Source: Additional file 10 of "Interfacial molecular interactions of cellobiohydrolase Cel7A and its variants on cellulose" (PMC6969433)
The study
The authors image single fluorescent molecules of the cellulose-degrading enzyme Cel7A from the fungus Trichoderma reesei on isolated cellulose fibrils in vitro, to measure how long they stay bound. They compare wild-type enzyme, a catalytically deficient mutant (E212Q), and versions of each cut down to the catalytic domain ("core", lacking linker and cellulose-binding module).

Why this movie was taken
It is a close-up of wild-type core enzyme on a cellulose fibril. Grey-scale TIRF microscopy shows only fluorescence within about 100 nm of the glass. Bright spots are Cy5-labelled enzymes; Cy5 can also bleach. The fibril is probably acid-polished algal cellulose on hydrophobic glass, though the caption does not specify this. Single panel, 1 frame per second; the red number is the frame count, 1 to 130 (about 130 s). The red crosses numbered 1 and 2 are added marks that the paper does not explain. No scale bar; methods give 220 nm per camera pixel.

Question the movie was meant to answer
How do individual enzyme spots behave over time, in presence, brightness and position?

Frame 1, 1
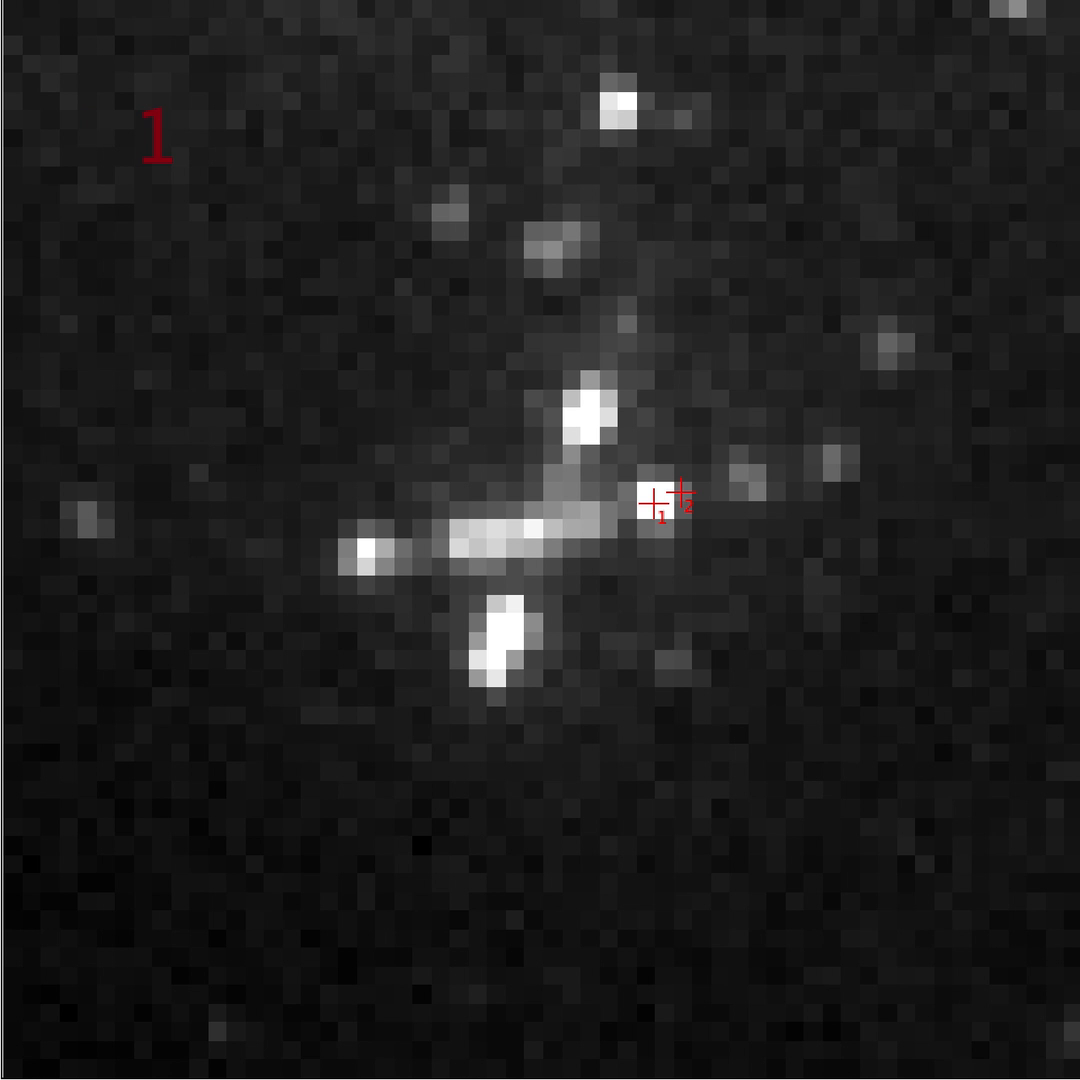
Each bright spot is one or more Cy5-labelled Cel7A catalytic domains held at the surface, because enzyme diffusing freely in solution moves too fast to form a sharp spot in a one-second frame. From other work, Cel7A threads the reducing end of a cellulose chain into a tunnel-shaped active site, cuts off cellobiose, and advances along the chain a few nanometres per second before stalling or letting go. The core keeps that tunnel but lacks the linker and cellulose-binding module, so its grip depends on the catalytic domain alone. The movie can probe how long each enzyme stays, whether its brightness drops in steps, and whether it moves. Disappearance alone cannot separate release from Cy5 bleaching.

At the start, many enzymes are already bound. They form a nearly continuous band about 2 µm long, with further spots roughly in line at both ends, so this row probably traces the fibril. A second row of bright spots meets it at an angle, perhaps another fibril. The brightest spots, including the one at mark 1, probably hold several enzymes or dyes; isolated dim ones may be single molecules, some perhaps stuck to glass. Mark 2 lies only about 0.3 µm away, along the presumed fibril. One frame cannot show movement or catalysis.

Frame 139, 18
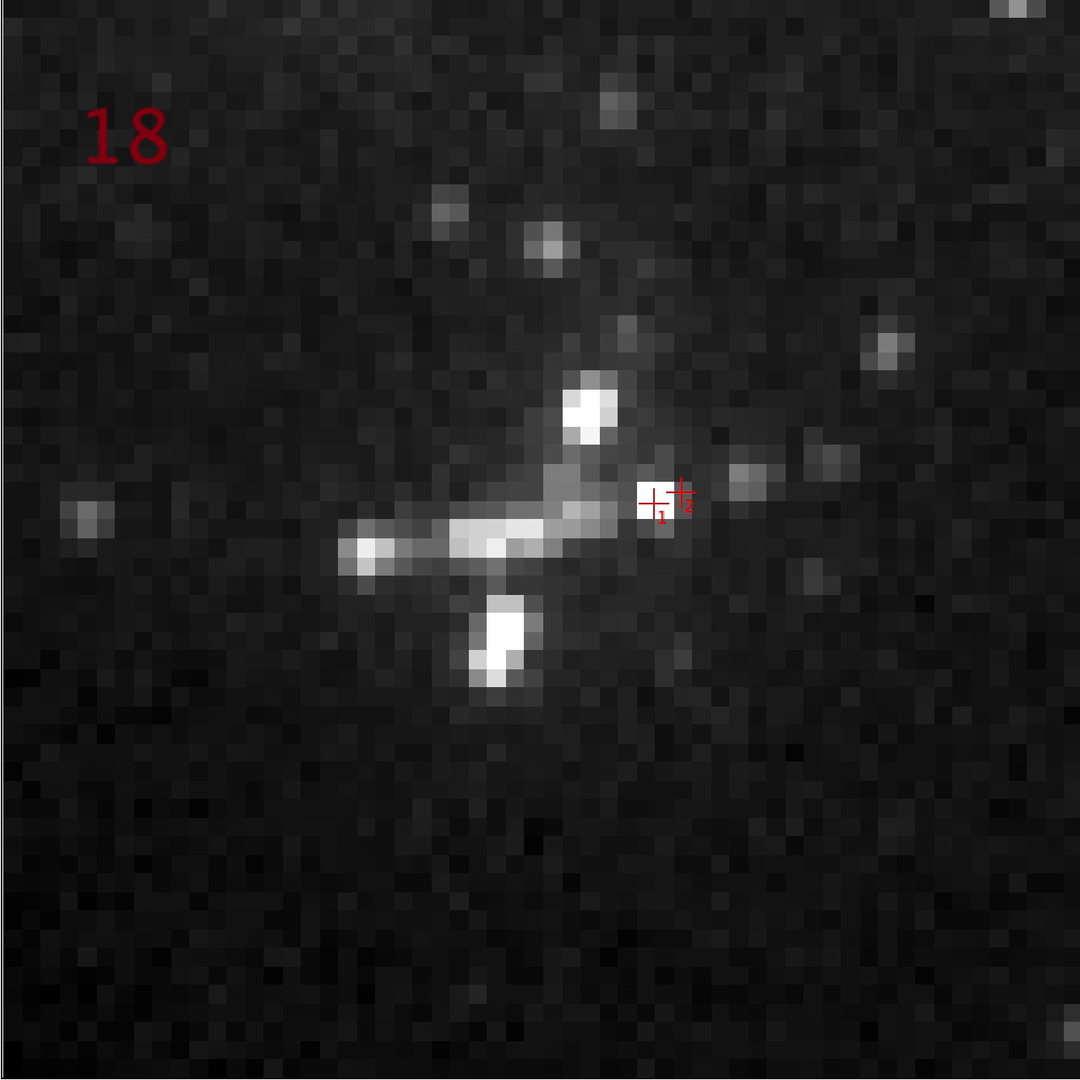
Most enzymes keep their hold through these 17 s. The spot at mark 1, the fibril-aligned band and the bright clusters in the crossing row stay in place, so many of these catalytic domains remain held without a cellulose-binding module. This does not show they are idle: at a few nanometres per second, a processive enzyme would travel less than one 220 nm pixel.

Turnover appears at a few sites. The bright spot far out beyond the crossing row drops between about 4 and 7 s to the level of the isolated dim spots, then holds steady. Such a step suggests that it held more than one dye and lost part of its signal by Cy5 bleaching or enzyme release. A dim neighbour beside another outlying spot is gone by 4 s. Well away from the fibril, an enzyme appears at 4 s and is gone by 7 s, probably a brief encounter with the glass. The band's middle brightens near 12 s and fades by 18 s, possibly a short-lived extra binding there.

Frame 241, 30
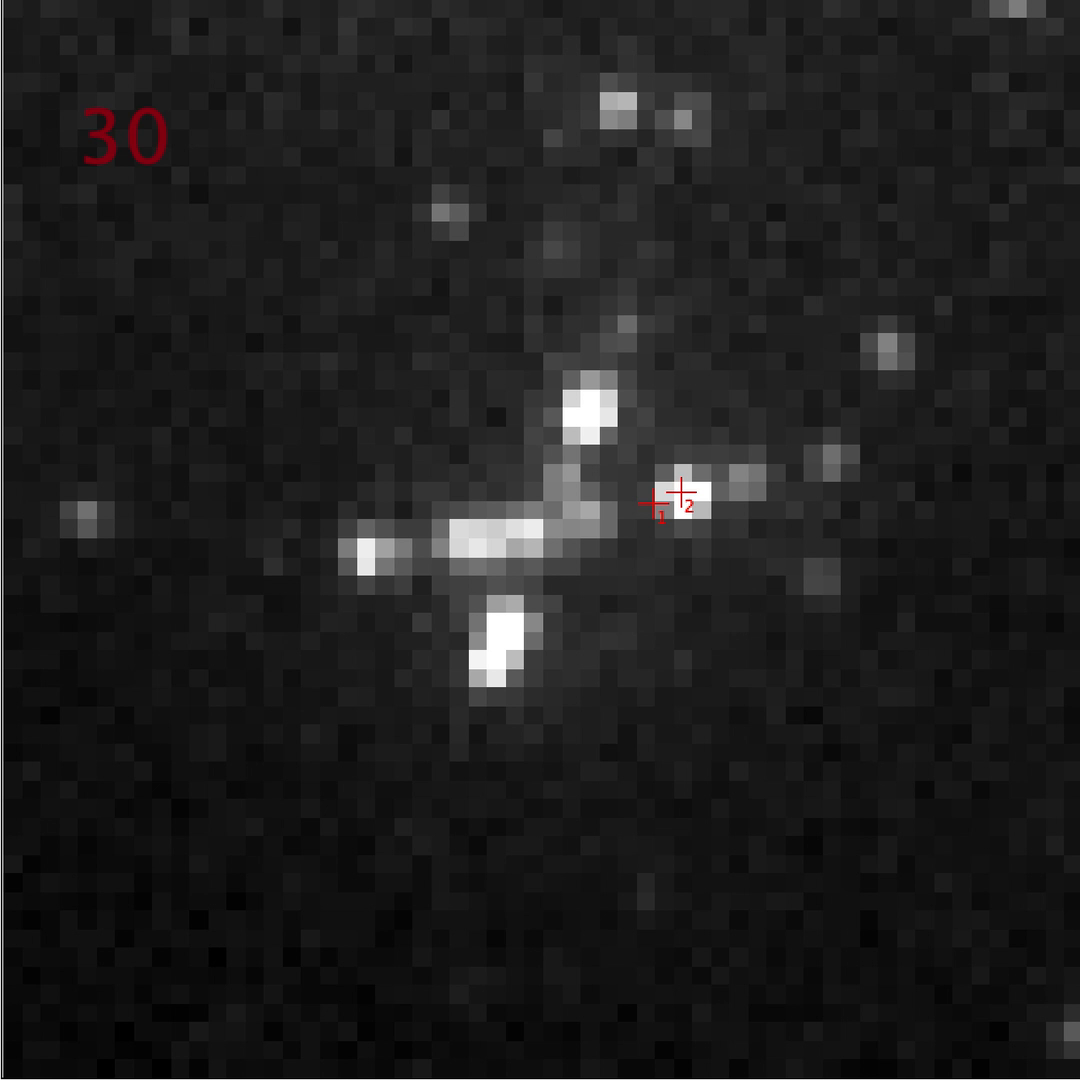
Enzyme signal leaves mark 1 and appears at mark 2 from one second to the next. The group at mark 1 holds until 23 s, loses at least a third of its signal by 24 s and keeps the rest, still a bright spot, through 28 s. At 29 s mark 1 is nearly dark and a similar amount of signal sits almost 0.4 µm away along the presumed fibril, with a little light still trailing toward mark 1; it brightens further at 30 s. Such a distance in about a second is over 100 times the 3.2 nm/s mean speed of Cel7A (PMC8390518), so cutting along the chain cannot explain it. The close match in time and brightness favours a group that let go and rebound, or slid; rapid jumps of up to 100 nm are known for Cel7A (PMC8390518). Loss at one site and binding at the next in the same second remains possible, and the extra gain at 30 s needs another enzyme or recovering dye. The neighbour beyond mark 2 does not shift, so the fibril as a whole did not move.

Elsewhere, a dim enzyme joins the far outlying spot by about 23 s and stays. The spot beyond the crossing row dips at 27 s, recovers by 29 s and nearly vanishes at 30 s, as a blinking dye or rebinding enzyme would. One off-fibril enzyme appears at 26 s and is gone by 30 s. The band and crossing clusters remain held.

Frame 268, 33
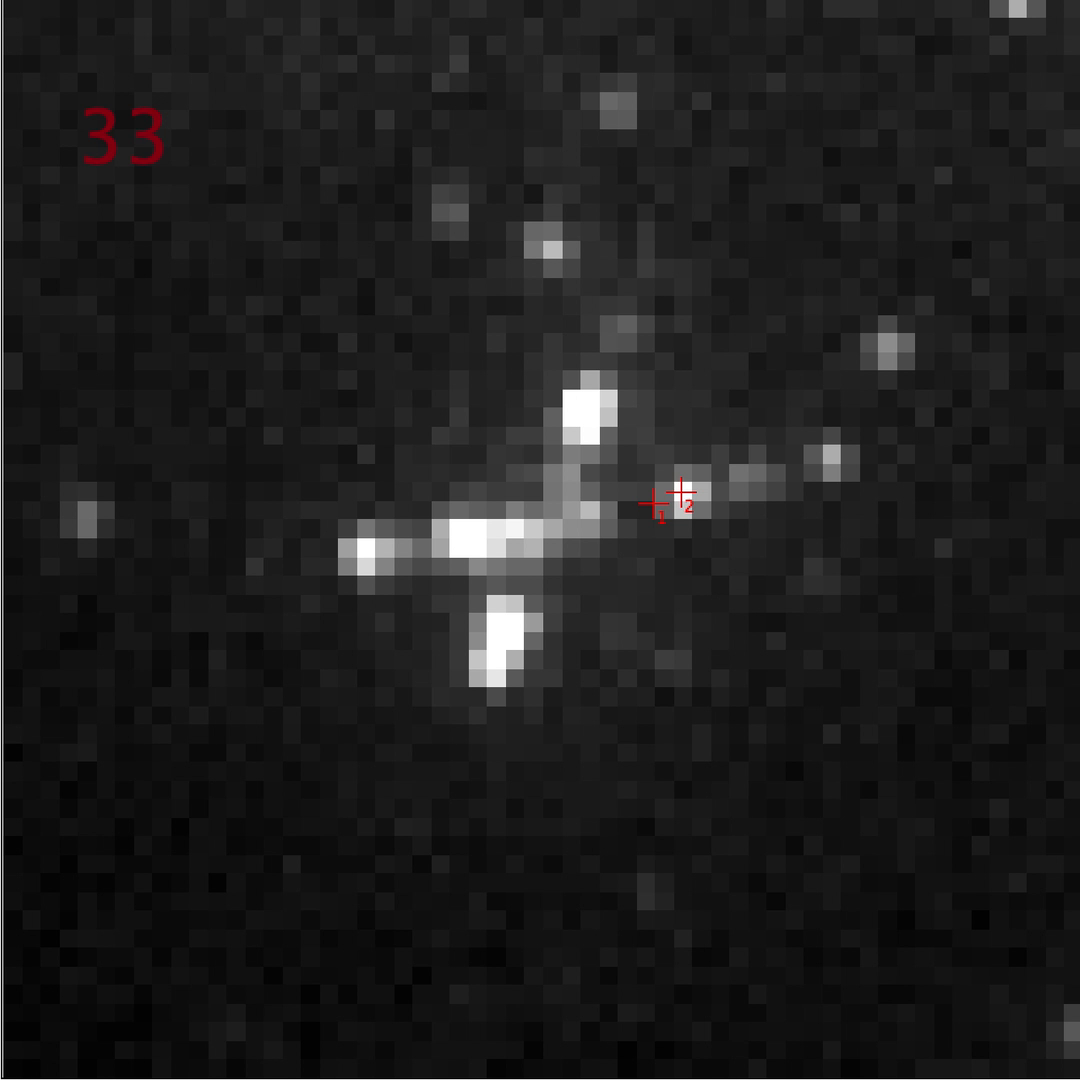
The enzymes at mark 2 hold their position but lose signal over these 3 s, shrinking from a broad bright spot to a smaller, dimmer one without travelling further along the presumed fibril. After arriving suddenly, they show no sign of fast, continued movement. They approach the brightness that mark 1 had just before the handover, so the extra signal gained at 30 s was short-lived, lost by release, bleaching or blinking. This still does not prove that the lasting part came from mark 1.

Beyond the crossing row, an enzyme signal returns by 32 s and strengthens at 33 s, within about a pixel of the faint remnant left at 30 s. This again fits Cy5 that blinked off and recovered, or a new binding event at the same site.

The band gains signal at its end away from the marks from 31 s, probably by enzyme binding or dye recovery. In the far outlying pair, the brighter member drops at 31 s, and the partner that joined by 23 s is gone by 33 s. The crossing clusters stay held.

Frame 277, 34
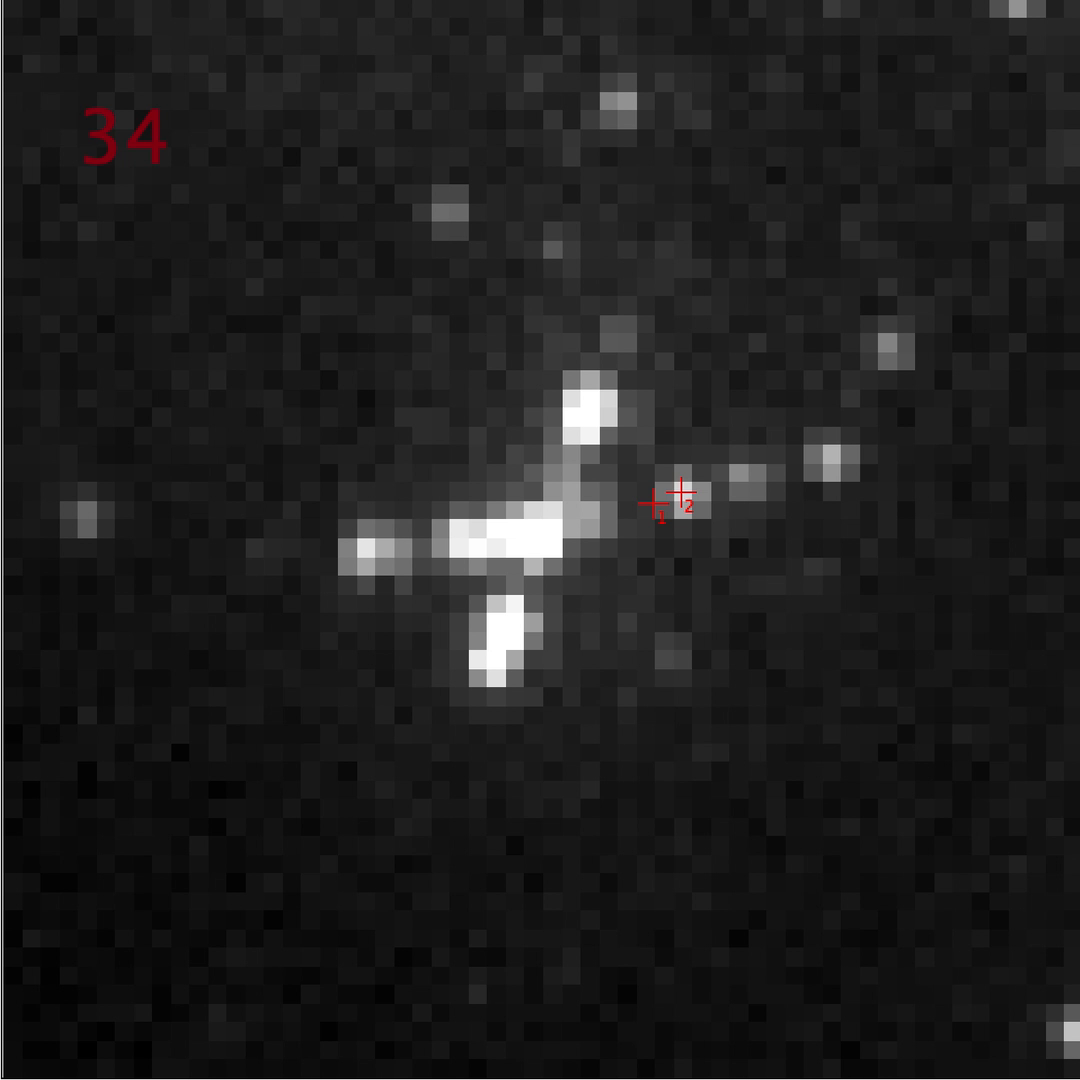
The cellulose-bound population gains signal abruptly where the band meets the crossing row: within this one second, the stretch beside the band's already bright end becomes equally bright, while that end dims only slightly. Processive cutting would carry an enzyme only a few nanometres in this time, so it cannot explain a gain spread over several pixels. More likely, one or more enzymes, perhaps a multi-dye cluster, bound from solution or hopped along the surface, or dark Cy5 recovered. The middle of the band also brightened briefly near 12 s, so this stretch may bind enzyme repeatedly; whether this gain lasts will show how firm the hold is.

Beyond the crossing row, the returned enzyme signal falls back to a faint remnant after about 2 s. After the dips at 27 and 30 s, this further on-off cycle at nearly the same place fits Cy5 blinking or repeated short binding. The enzymes at mark 2 dim further without moving. The outlying spot beyond them on the presumed fibril brightens by 33-34 s, but it lies nearly 2 µm away and the neighbour between them does not change, so a transfer cannot be claimed. The crossing clusters hold.

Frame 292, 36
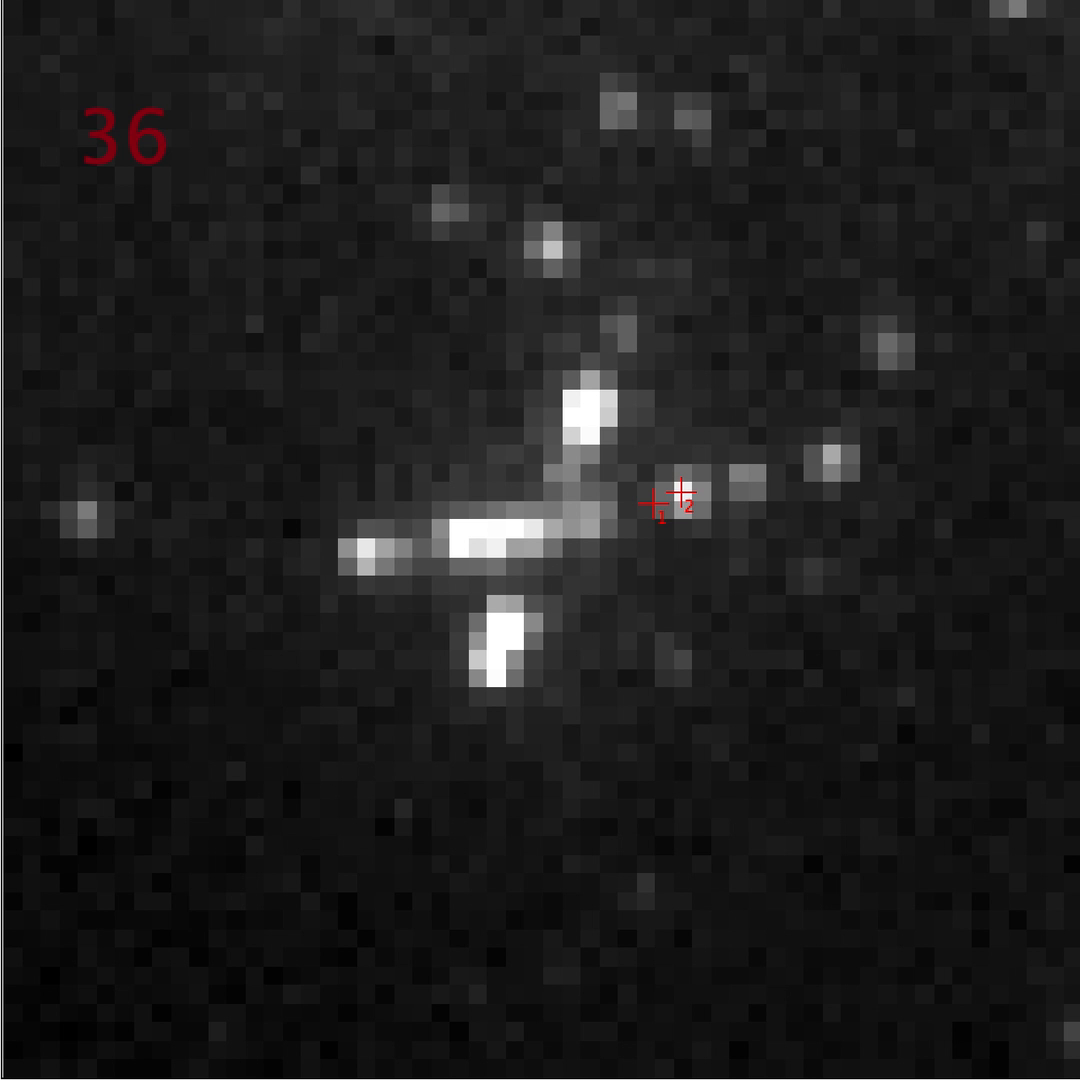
The enzymes that brightened the stretch near the junction do not keep a lasting hold. Their signal stays high at 35 s, then drops sharply by 36 s, leaving the band's older bright end in place. A stay of about 2 s fits brief binding at an already crowded site, although Cy5 blinking could produce the same pattern. No neighbouring stretch gains clearly as this one fades, so release or a dark dye is likelier than a slide along the band, though spots this crowded cannot be tracked individually.

Beyond the crossing row, the enzyme signal is back at 35 s and still on at 36 s, at the same place. This further return strengthens the case for a blinking dye or a repeatedly occupied site. A dim neighbour also appears beside the far outlying spot, while an off-fibril enzyme loses most of its signal in the last second.

The enzymes at mark 2 flicker within a narrow range without moving, so their decline since 30 s has levelled off. The crossing clusters stay held.

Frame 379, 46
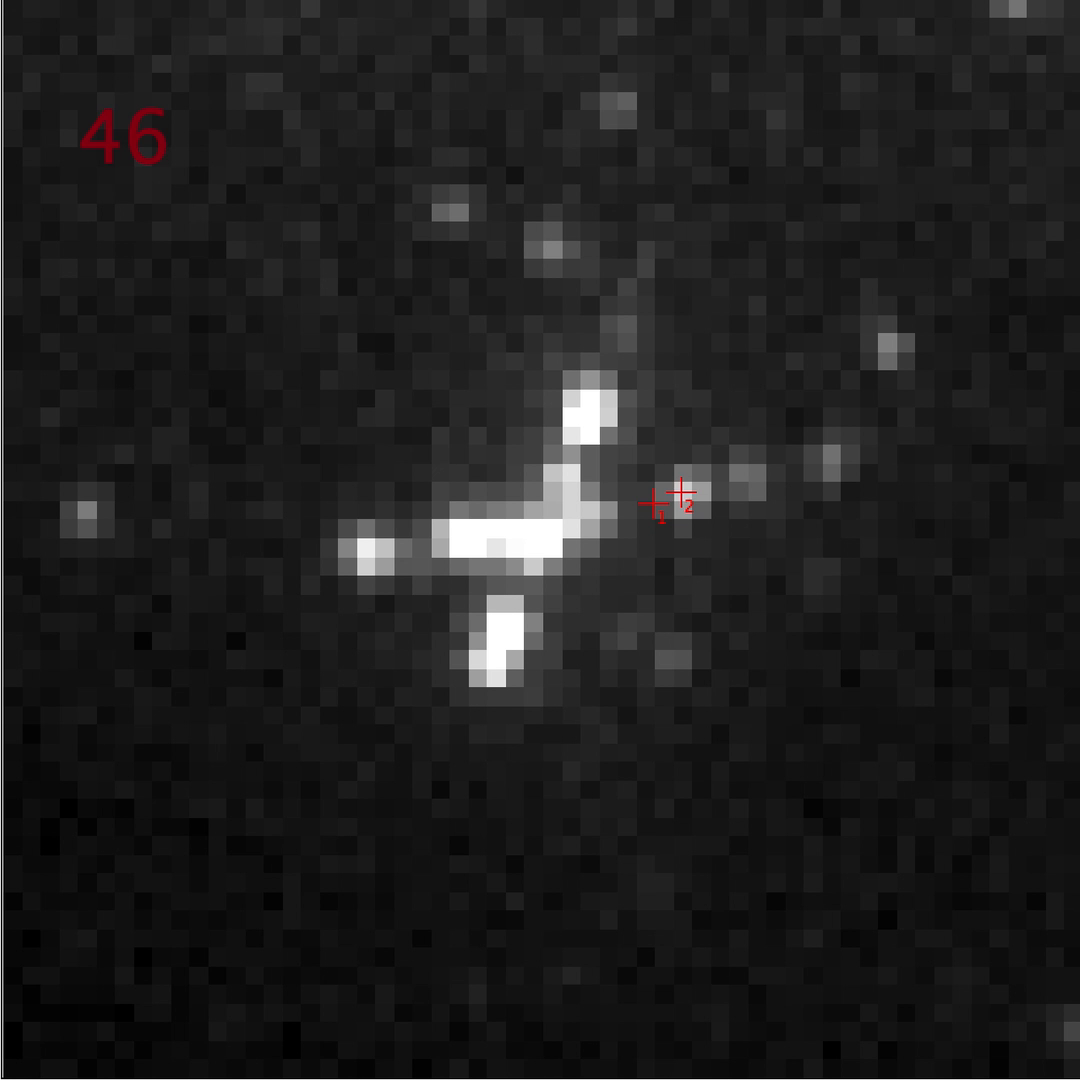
The enzymes on the band, its junction and the link to the crossing cluster fluctuate, then surge together for about 2 s. The whole band weakens at 37 s and recovers at 39 s. From 41 to 44 s the stretches disagree: the link falls to its lowest signal while the junction end of the band climbs, and by 45 s the band's outer end has dimmed. At 45-46 s all of them rise, most sharply in the link. Isolated spots and mark 2 do not rise in step, so brighter illumination is not the cause. The opposite changes at 41-45 s favour local binding, release or dye recovery at separate sites. A loosely attached stretch of fibril moving closer to the glass could still add to the shared surge, but it would not easily explain the disagreement before it.

The enzymes at mark 2 stay in place at a nearly constant level. Beyond the crossing row, the returned signal dims but remains visible. The far outlying spot's new neighbour is gone by about 39 s. Beside the crossing row, one dim off-fibril site that has been lit for most of the movie goes dark at 39-40 s and returns by 41-42 s, and a fainter one joins it; both remain at 46 s.

